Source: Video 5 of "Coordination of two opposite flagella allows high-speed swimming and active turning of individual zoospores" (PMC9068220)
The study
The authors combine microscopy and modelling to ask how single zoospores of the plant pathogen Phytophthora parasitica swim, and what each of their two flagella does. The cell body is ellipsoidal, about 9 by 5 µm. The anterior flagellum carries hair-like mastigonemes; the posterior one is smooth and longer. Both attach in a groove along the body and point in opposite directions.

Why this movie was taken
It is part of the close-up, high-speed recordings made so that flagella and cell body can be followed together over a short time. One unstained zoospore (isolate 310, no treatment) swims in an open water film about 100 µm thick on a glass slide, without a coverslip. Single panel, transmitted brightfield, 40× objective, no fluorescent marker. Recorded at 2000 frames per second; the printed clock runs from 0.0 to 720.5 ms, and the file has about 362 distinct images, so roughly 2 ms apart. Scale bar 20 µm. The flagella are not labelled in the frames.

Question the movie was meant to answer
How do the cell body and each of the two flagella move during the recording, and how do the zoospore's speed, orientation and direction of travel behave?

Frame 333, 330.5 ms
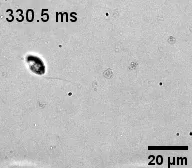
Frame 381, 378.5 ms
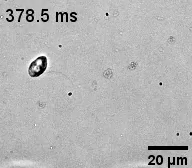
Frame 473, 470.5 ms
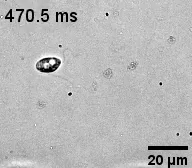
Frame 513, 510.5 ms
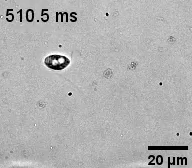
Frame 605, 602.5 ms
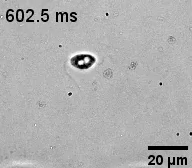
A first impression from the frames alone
The posterior flagellum switches off for about 300 ms while the anterior one keeps working, and the switch brackets the halt, turn and re-acceleration. Frames: repeated 5 to 6 ms bends are last seen near 326 ms. From 330 to about 626 ms the filament is one smooth, slowly changing curve, and a repeating wave is back by 642 ms. The body swing starts within a few ms of the stop. Inference: each axoneme has its own on/off control, so the turn is a programmed gait with one motor idle rather than general motor failure. Known from other work: flagella can enter calcium-dependent quiescence; whether that applies here is a guess. The anterior flagellum is too faint at 320 to 350 ms to say which of the two changed first.

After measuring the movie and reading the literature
Rear flagellum pauses while front one turns cell
In both turns where it could be followed (2 of 2 cells), the rear flagellum of this swimming spore stopped visibly beating for about 300 thousandths of a second while the front one worked and the cell turned; this is real, and it is already a headline result of the paper the movie comes from.

A Phytophthora zoospore has a front flagellum that pulls and a rear one that trails. The first reader proposed that during the turn in Video 5 the rear one switches off for about 300 ms while the front one keeps working. The observation holds, and it is the source paper's own conclusion.

The limits come first. Two cells could be measured, in one focal plane. Calcium control was not tested. The order of rear stop, front gait change and body swing cannot be resolved, since all fall within a few ms and the front flagellum cannot be followed at frames 333-358.

With the static background removed, the rear filament carries bends to about frame 329, is a smooth arc from about 335 to 630, then bends again. Sideways beat motion is 0.77 µm before, 0.08-0.10 µm during and 0.64 µm after.

The main rival is a beat seen edge-on. The movie contains that case near frame 201: the beat shrinks to 0.12-0.15 µm, yet three rings along the filament share one frequency and correlate at 0.74. Between window centres 481 and 561 of the arrest, rings share no frequency and correlate at -0.27 to 0.08. In the first 90 ms or so a small motion, about 0.1 µm, is partly correlated between rings, so faint residual beating early on is not excluded.

Video 6, another cell, falls from 0.98 to 0.13-0.19 µm for about 278 ms and recovers to 1.06 µm. Video 4 beats with both flagella in the straight run but loses the rear one in the turn; Video 2 shows no flagella. So 2 of 2 turns that can be followed show the pause.

Front strokes appear from frame 359 and are continuous from about 411. This excludes general motor failure and supports separate regulation of the two flagella; a 'programmed gait' is inference. The pause does not neatly bracket halt and re-acceleration: speed drops from about 160 to 113 µm/s before it and is back to 143 µm/s by frame 560.

The paper states the pause in its abstract, Video 5 legend, Turning events section and Figure 4. Turning with some flagella idle is also known in quadriflagellate algae.

One mismatch is worth a note. The paper credits the late spurt to the front flagellum at about 110 Hz, before the rear resumes. I measure 82-84 Hz, and the peak (267 µm/s, frame 635) falls while the rear restarts. It is one event.

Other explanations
1. Beat continues edge-on or out of plane (about 4%). The known edge-on stretch keeps one frequency on three rings and correlation 0.74; late arrest (centres 481-561) keeps neither. Early arrest (361, 401) is partly correlated, so faint beating there is not excluded. Amplitude alone does not separate the two well (0.12-0.15 against about 0.1 µm). Only out-of-plane imaging would settle it; none is available.

2. Filament lost to focus or noise (under 2%). It stays traceable; contrast falls modestly, -6.3 before to -4.1 late.

3. Sampling alias (under 1%). Absolute posterior frequency could be folded at 2 ms spacing, but Video 6 at 1 ms shows the pause too.

4. General motor failure (under 1%). Excluded by anterior strokes and speed recovery before restart.

5. Body swing causes the stop, or anterior gait change comes first: cannot tell. All fall within a few ms, the filter smears several frames, and the anterior is too faint at frames 333-358.

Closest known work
PMC9068220 (opened; source, nearest): same event, same movie, same conclusion. Left as new: only the amplitude time course and duration, which are refinements.
PMC7017343 (opened, passages): quadriflagellate algae restrict beating to some flagella while others are quiescent, giving large-angle turns. Same principle; different organisms.
PMC11554144 (opened, passages): Phytophthora run-and-tumble and glutamate, cites Tran et al.; posterior arrest not measured in the passages read.
PMC9586295 (opened, passages): Heterosigma turns at walls change both flagella; different trigger.
PMC7616082 (not opened; abstract opening): run-stop-shock in an octoflagellate, with whole-cell stops.

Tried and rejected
Plain gain hid the flagella; replaced by background subtraction. The 15 µm track gave false large amplitudes in arrest from tracker jumps, and the 14 µm ring reads up to 0.31 µm there, so amplitudes come from 12.5 µm. The 10 µm ring is contaminated as the filament base sweeps round the body. My first statement that arrest has 'no stable peak' was too strong: single-ring spectra do show small peaks (10.3 times the median at 227 Hz), higher than the 4.0 times in the edge-on stretch; the cross-ring test replaces it. First Video 6 body track jumped, redone. The Video 6 peak frequency before the turn (330 Hz at 4.9 times median) is not trusted.

